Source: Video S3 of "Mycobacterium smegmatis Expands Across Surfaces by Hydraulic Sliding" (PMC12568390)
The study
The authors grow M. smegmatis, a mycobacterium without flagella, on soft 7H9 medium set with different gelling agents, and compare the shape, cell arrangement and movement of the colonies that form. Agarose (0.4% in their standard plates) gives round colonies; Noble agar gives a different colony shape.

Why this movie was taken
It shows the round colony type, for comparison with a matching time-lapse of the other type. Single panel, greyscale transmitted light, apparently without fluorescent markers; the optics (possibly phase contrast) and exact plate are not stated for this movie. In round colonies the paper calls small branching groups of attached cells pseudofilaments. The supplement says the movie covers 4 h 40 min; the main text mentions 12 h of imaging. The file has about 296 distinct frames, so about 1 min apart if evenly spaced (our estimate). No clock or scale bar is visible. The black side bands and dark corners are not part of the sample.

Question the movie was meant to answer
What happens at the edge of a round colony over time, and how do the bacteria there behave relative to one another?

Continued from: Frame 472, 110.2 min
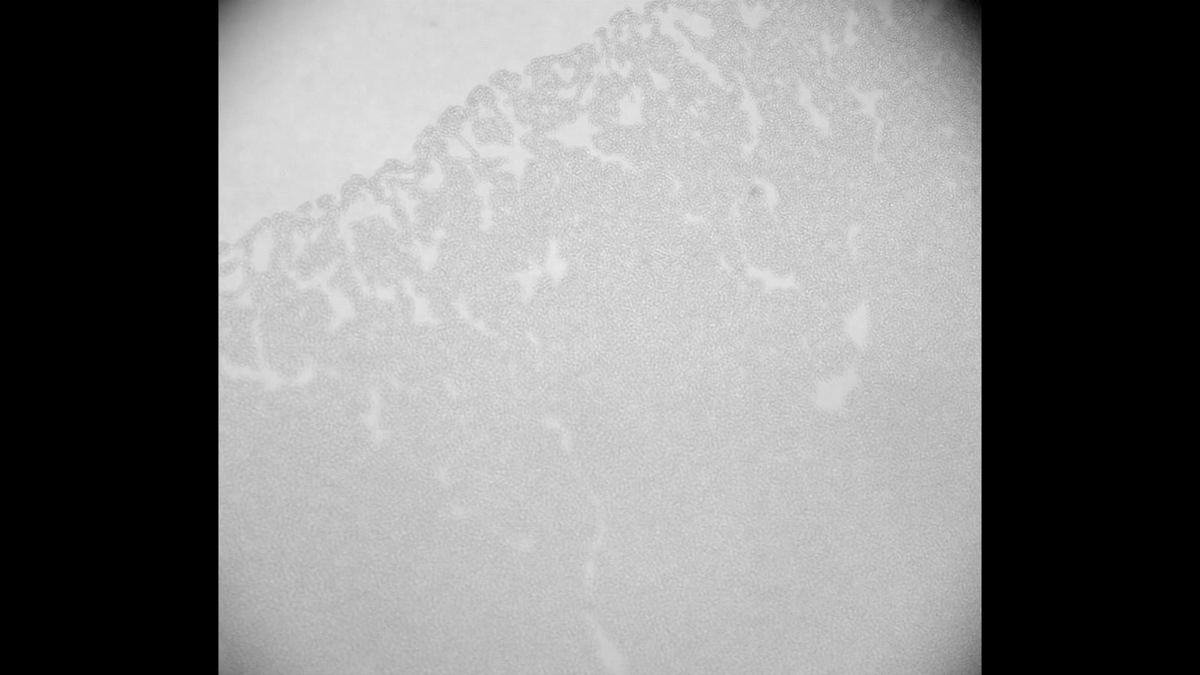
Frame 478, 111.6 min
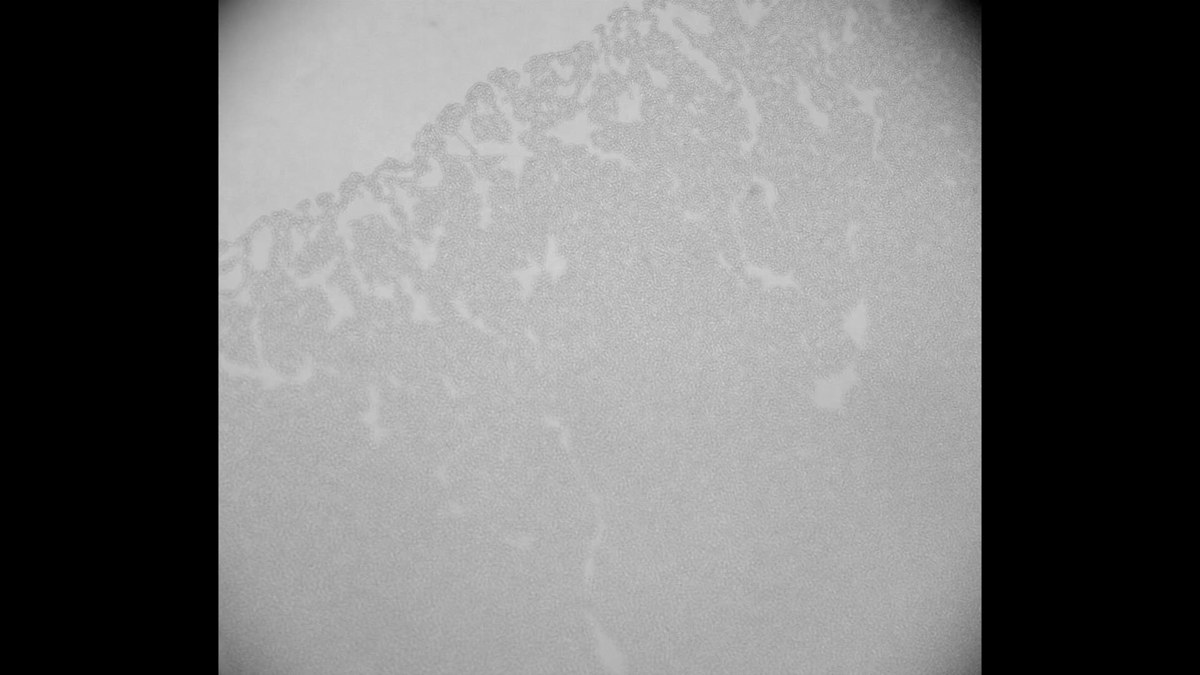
The colony's organisation does not visibly change in this short interval. Its rim creeps outward by less than a cell length, and the deep gaps and interior crack move as little or less. Cells doubling in about three hours would elongate by only about 0.5% in this time, so the shift fits slow, growth-driven sliding. The mark on the gel ahead stays within a fraction of a cell length of its earlier place, so little of the longer advance can be stage drift.

Sharper focus shows that the sealed look of the rim in the last note was blur: narrow openings still separate several rounded clusters. The small knob and its larger neighbour remain distinct, each apparently held to the sheet by a narrow neck of cells, and neither pulls ahead now. Rods also still arch around cell-free spaces just behind the front, and the thin bridging strand is intact. These narrow attachments have probably carried the load of the moving sheet for many minutes without breaking, which helps keep neighbours together and the front even.

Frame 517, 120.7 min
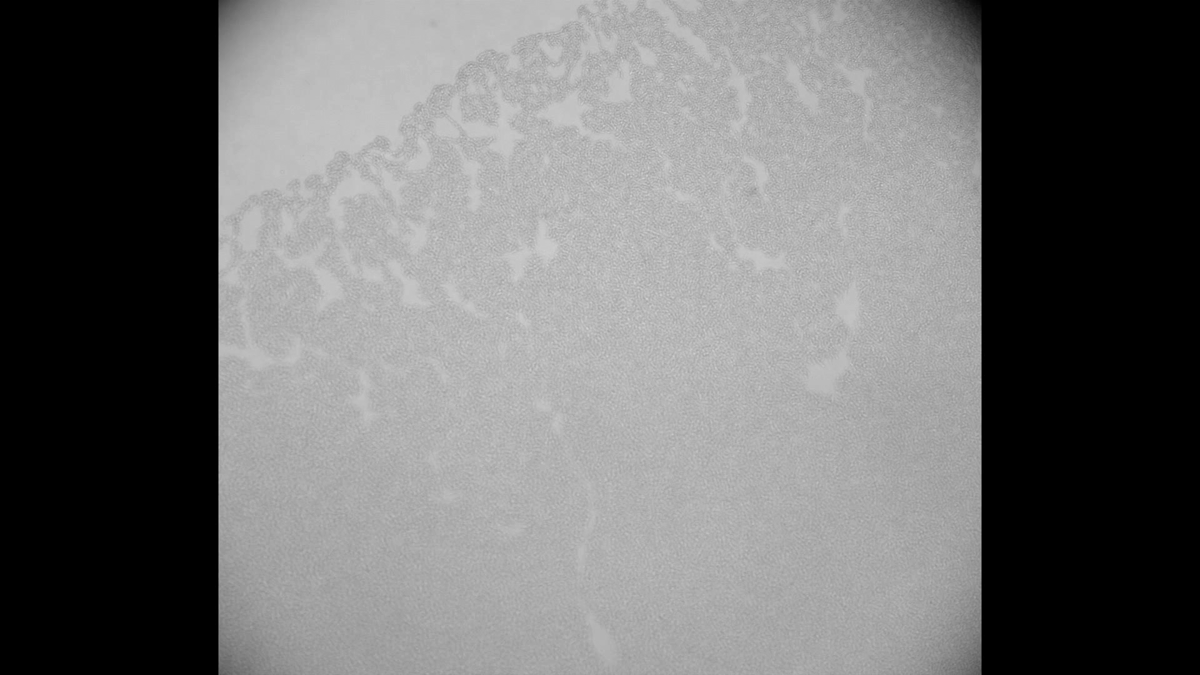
The colony keeps expanding outward as a linked sheet, gradually and without a sudden slip. The rim advances roughly two to three cell lengths, while the deepest crack moves only about two-thirds as far, so the mesh between them lengthens by around 1–2%. Uniform stage drift cannot create that difference. Cells doubling in about three hours would add about 3.5% of new length in nine minutes, so growth is more than sufficient. The rest may be lost to sideways strain or pore filling too small to detect, or these cells may grow more slowly than assumed.

Widely separated gaps in the interior move almost in parallel, so most of the measurable extension is still toward open gel. At the front, the rounded pseudofilaments keep their order and narrow necks, arches still span the gaps behind them, and the thin bridging strand remains intact. The attached cells therefore advance with their neighbours, and neither clusters nor single cells scout ahead.

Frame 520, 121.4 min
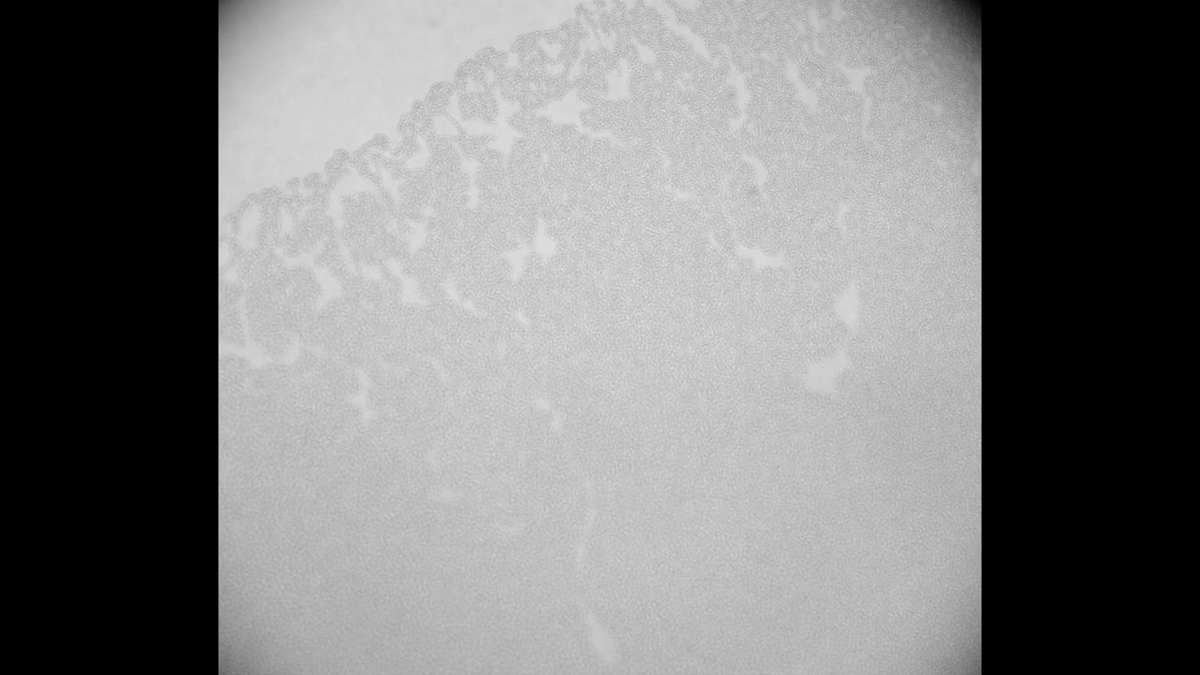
The colony's organisation does not visibly change in these 40 seconds or so. The rim and the gaps behind it shift by at most a small fraction of a cell length, and the deep crack stays essentially where it was. Cells doubling in about three hours would lengthen by only about 0.3%, so growth-driven sliding could be continuing at its earlier pace without showing here. This also means there was no sudden slip or recoil, as might be expected if a load-bearing link had snapped.

The rounded pseudofilaments keep their order, the thin bridging strand still spans its gap, and no cells have left the sheet. Rods still fringe the largest deep gaps, so cells there have not closed in to fill them. The rim clusters look smoother and more sealed only because focus and illumination changed, not because neighbouring clusters have fused.

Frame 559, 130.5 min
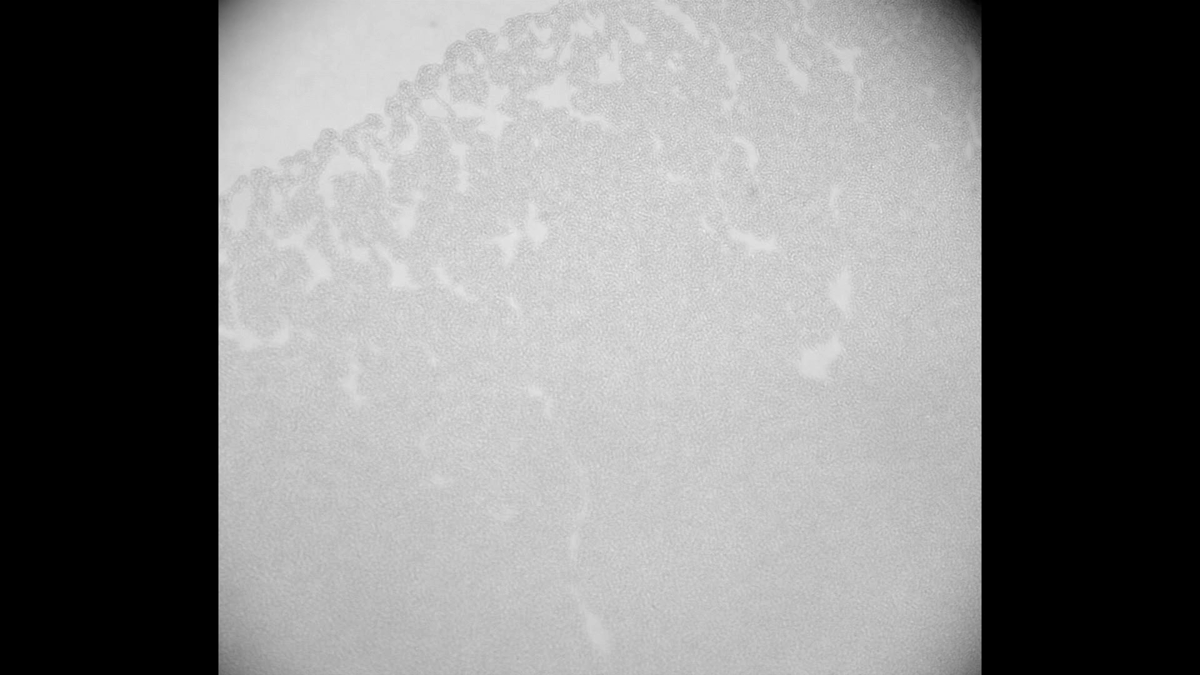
The colony keeps sliding outward as a linked sheet at a steady pace, with growth probably supplying the push. The rim advances roughly three cell lengths while the deepest crack moves only about 60–70% as far, so the mesh between them stretches by around 2%. That repeats the previous nine-minute advance, and uniform stage drift cannot create the difference.

Cells doubling in three hours would add about 3.5% of new length, so these cells may be growing more slowly than that, or some new material may enter pores too small to measure. Several narrow interior cracks look fainter now, but they keep their length and shape while focus softens, so this does not show rods closing them. The larger gaps stay open and keep their shapes.

At the front, the small knobs stand out a little less individually, but the rounded clusters keep their order. The thin bridging strand survives, and no cell leaves the sheet.

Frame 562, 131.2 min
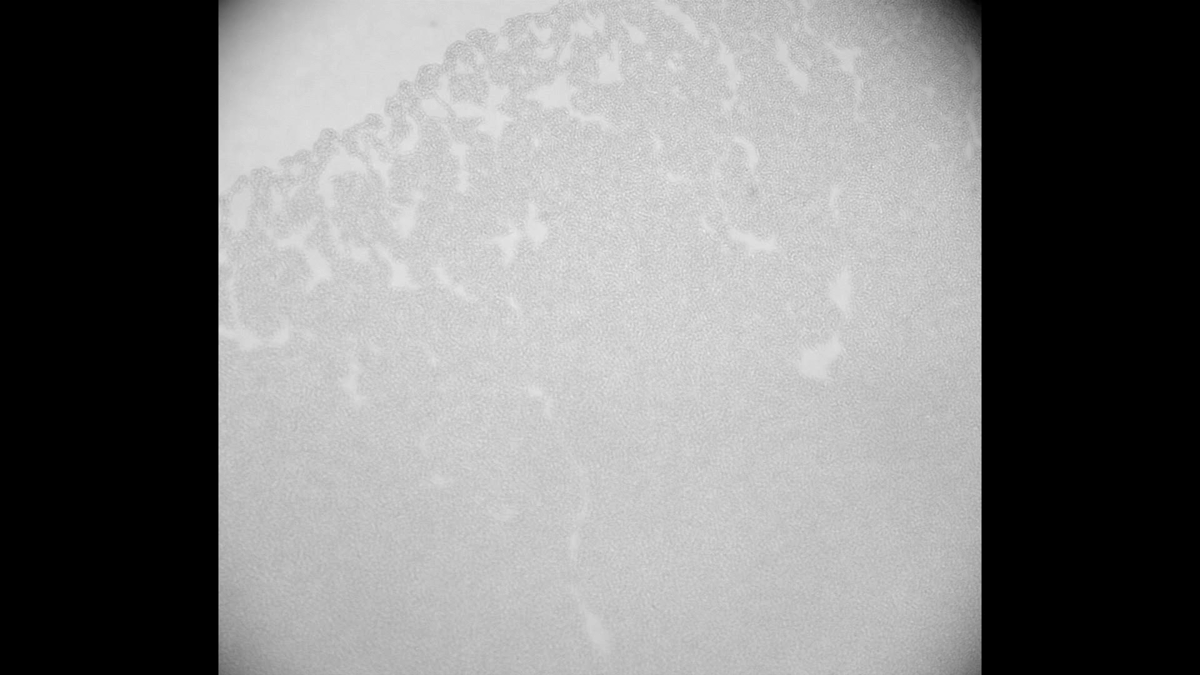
The colony shows no visible change over these 40 seconds or so. The rim, the gaps behind it and the deep crack all keep their places, the rounded pseudofilaments keep their order, and no cell leaves the sheet. At the recent pace of two to three cell lengths in nine minutes, the rim should advance only about a fifth of a cell length, and cells doubling in about three hours would lengthen by only about 0.3%. Growth-driven sliding could therefore be continuing unseen. Because distinct images are roughly a minute apart, the two views may even be the same exposure, so this stillness is not evidence that the colony has paused.

The faint interior slits neither close further nor reopen, so this interval cannot test whether elongating rods are filling them.

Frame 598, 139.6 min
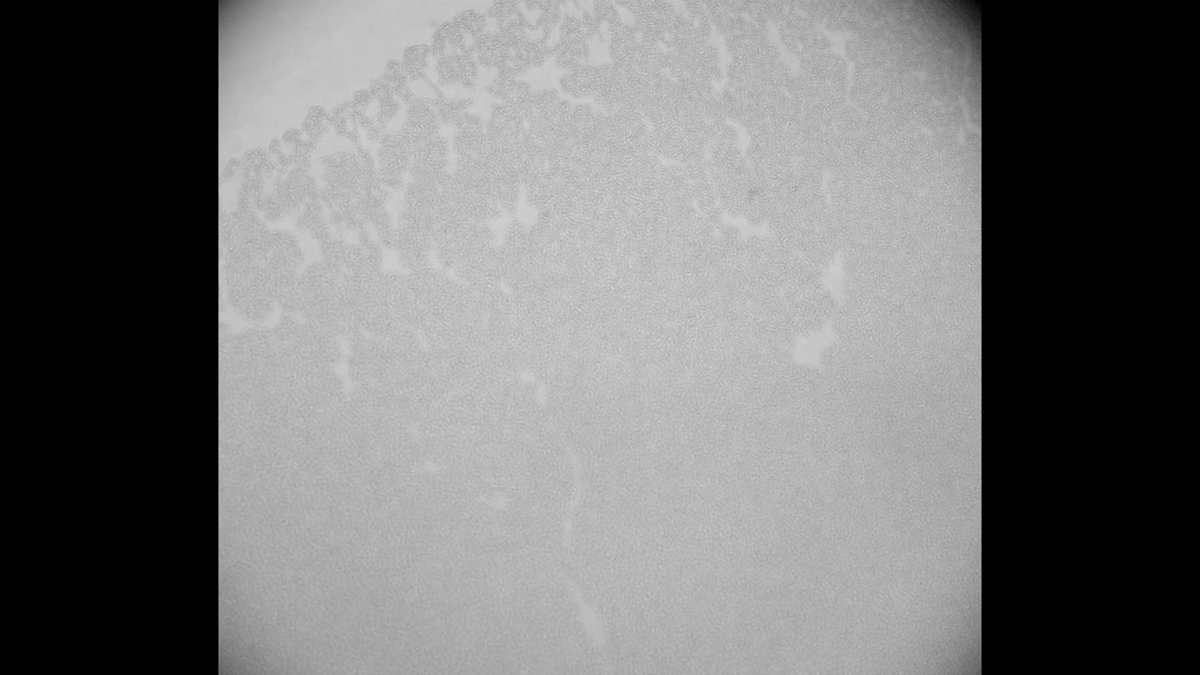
The colony keeps spreading outward as a linked sheet, pushed at a steady pace by what is probably growth throughout the mesh. The rim advances nearly three cell lengths in a little over eight minutes, while the deepest crack moves only about 60% as far, so the mesh between them lengthens by around 2%. This is the third such interval with nearly the same advance and a similar rim-to-interior difference, as expected if the driving force and surface friction are barely changing.

Sharper focus separates the front again into rounded pseudofilaments with narrow openings between them. They keep their order, the thin bridging strand holds, and no cell scouts ahead. The narrow interior slits that had looked faint are distinct again at the same length, so they have persisted throughout. Filling of these slits therefore does not explain why the mesh lengthens less than the 3% or so that three-hour doubling would add; slower growth, or undetected sideways strain, remains possible.

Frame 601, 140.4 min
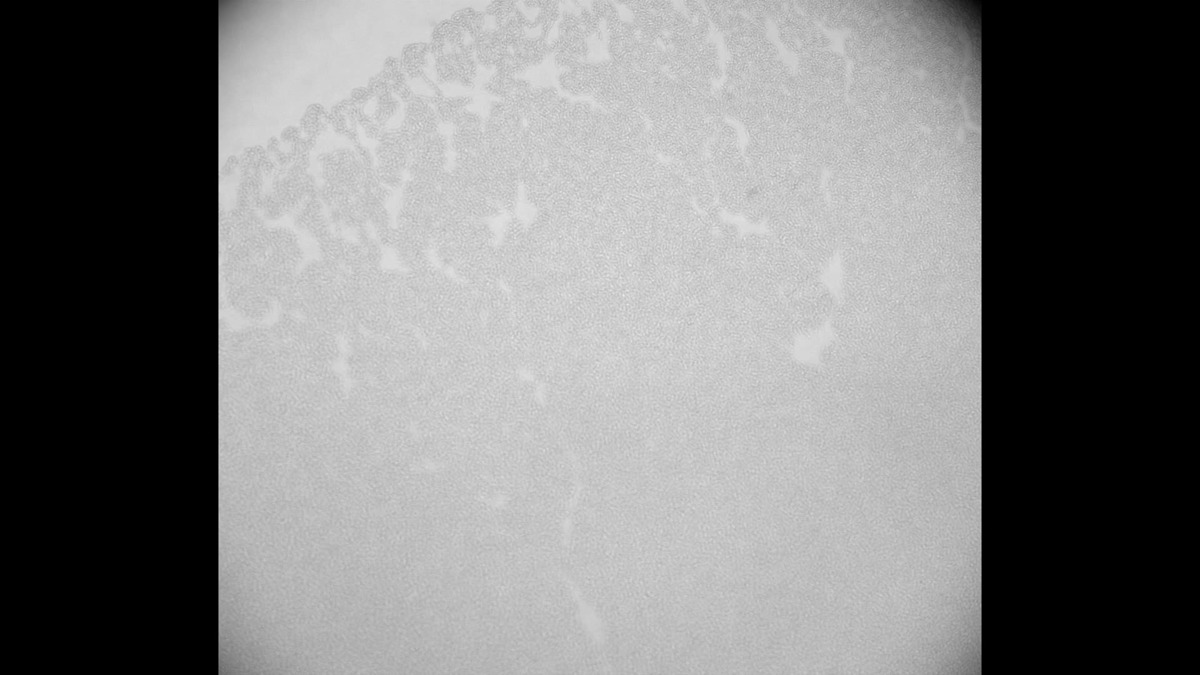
The colony's organisation does not visibly change in less than a minute. The rim and the gaps just behind it shift toward the bare gel by a small fraction of a cell length, while the deepest crack stays essentially in place. The earlier pace predicts about that much, but with the lighting and focus also changing, this cannot be separated from a small drift.

The curved crack deep in the interior now looks thinner and more broken. Cells doubling in about three hours would lengthen by only about 0.3% in this time, far too little to fill it, so the change is almost certainly optical. This supports the view that fading slits are poor evidence for cells closing pores.

The rounded pseudofilaments at the front keep their order and their narrow openings, and the thin bridging strand still spans its gap. No cluster pulls ahead or recoils, so the attachments appear to be holding.

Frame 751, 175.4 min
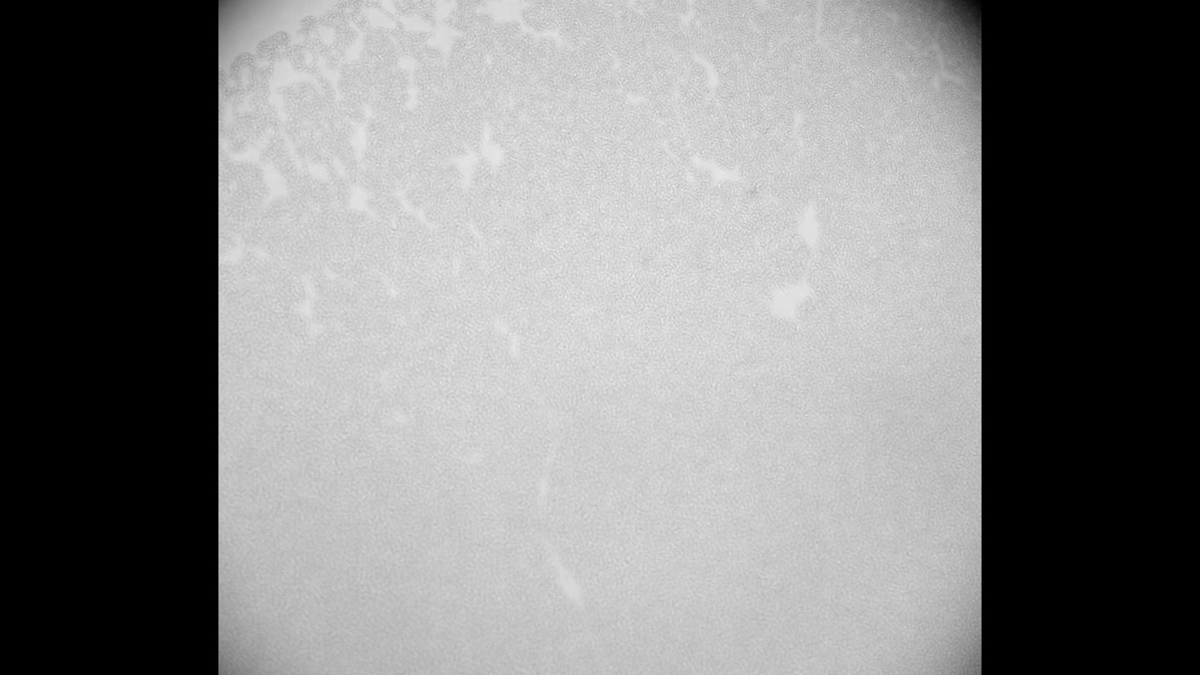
Growth throughout the mesh keeps pushing the colony outward, and the longer interval shows the resulting stretch clearly. The rim advances roughly ten cell lengths at a steady pace, gaps midway back move about three-quarters as far, and the deepest crack about half. This graded displacement rules out stage drift alone, and means each row adds to the push from those behind it. The mesh lengthens outward by about 8%. Two gaps lying side by side separate by about 2%, but averaged over the field sideways stretch stays below 1%, so neighbours still seem to channel expansion toward the open gel.

Together these give roughly 8–9% more area, short of the 14% expected from three-hour doubling. Slower growth is one likely reason; doubling slows on poorer carbon sources, for example [PMC5506092]. Pore filling is another: the largest interior gap loses roughly a sixth of its area while the mesh around it stretches, so cells are probably moving or growing into it. The two-lobed gap shrinks by about a tenth and stays open.

Along the visible rim, rounded pseudofilaments keep their order and none escapes, so attachments still appear to hold neighbours together. Much of the front has left view.

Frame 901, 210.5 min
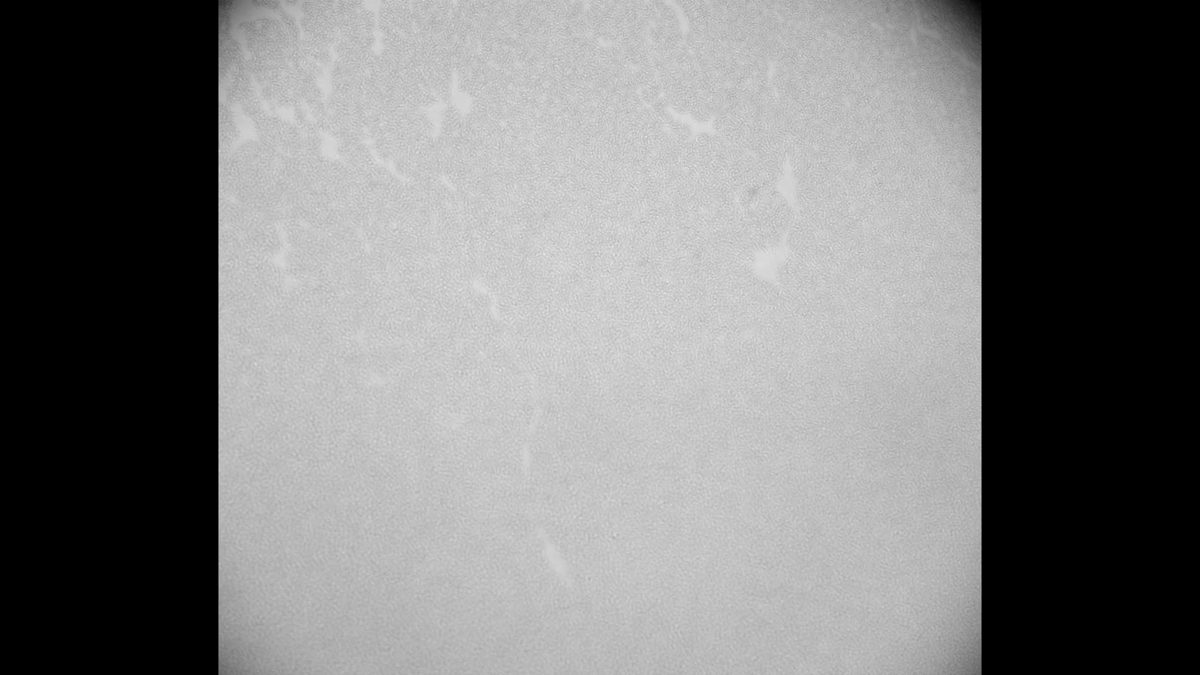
The colony keeps expanding by distributed growth, at almost the same rate as in the previous 35 minutes. Gaps behind the rim move steadily outward by seven to eight cell lengths, without a slip or pause, while the deepest crack moves only 40–50% as far. The mesh between them lengthens by about 8%, while gaps side by side separate by at most about 2% and the field average is well under 1%. That again makes 8–9% more area, so neither the growth supplying the push nor friction with the gel has visibly changed, and crowding is not yet slowing the sheet.

Most larger gaps keep their outlines and relative order, so the attached cells are carried along without large-scale mixing. The largest interior gap again loses about a tenth of its area, while the two-lobed gap stays open at its waist, so filling seems to be slow and uneven. One narrow slit appears longer along the outward direction, perhaps because the mesh is being stretched. Smaller deep pores fade, but low contrast prevents calling this filling.

The front has now left view, so whether edge clusters stay tethered can no longer be tested.

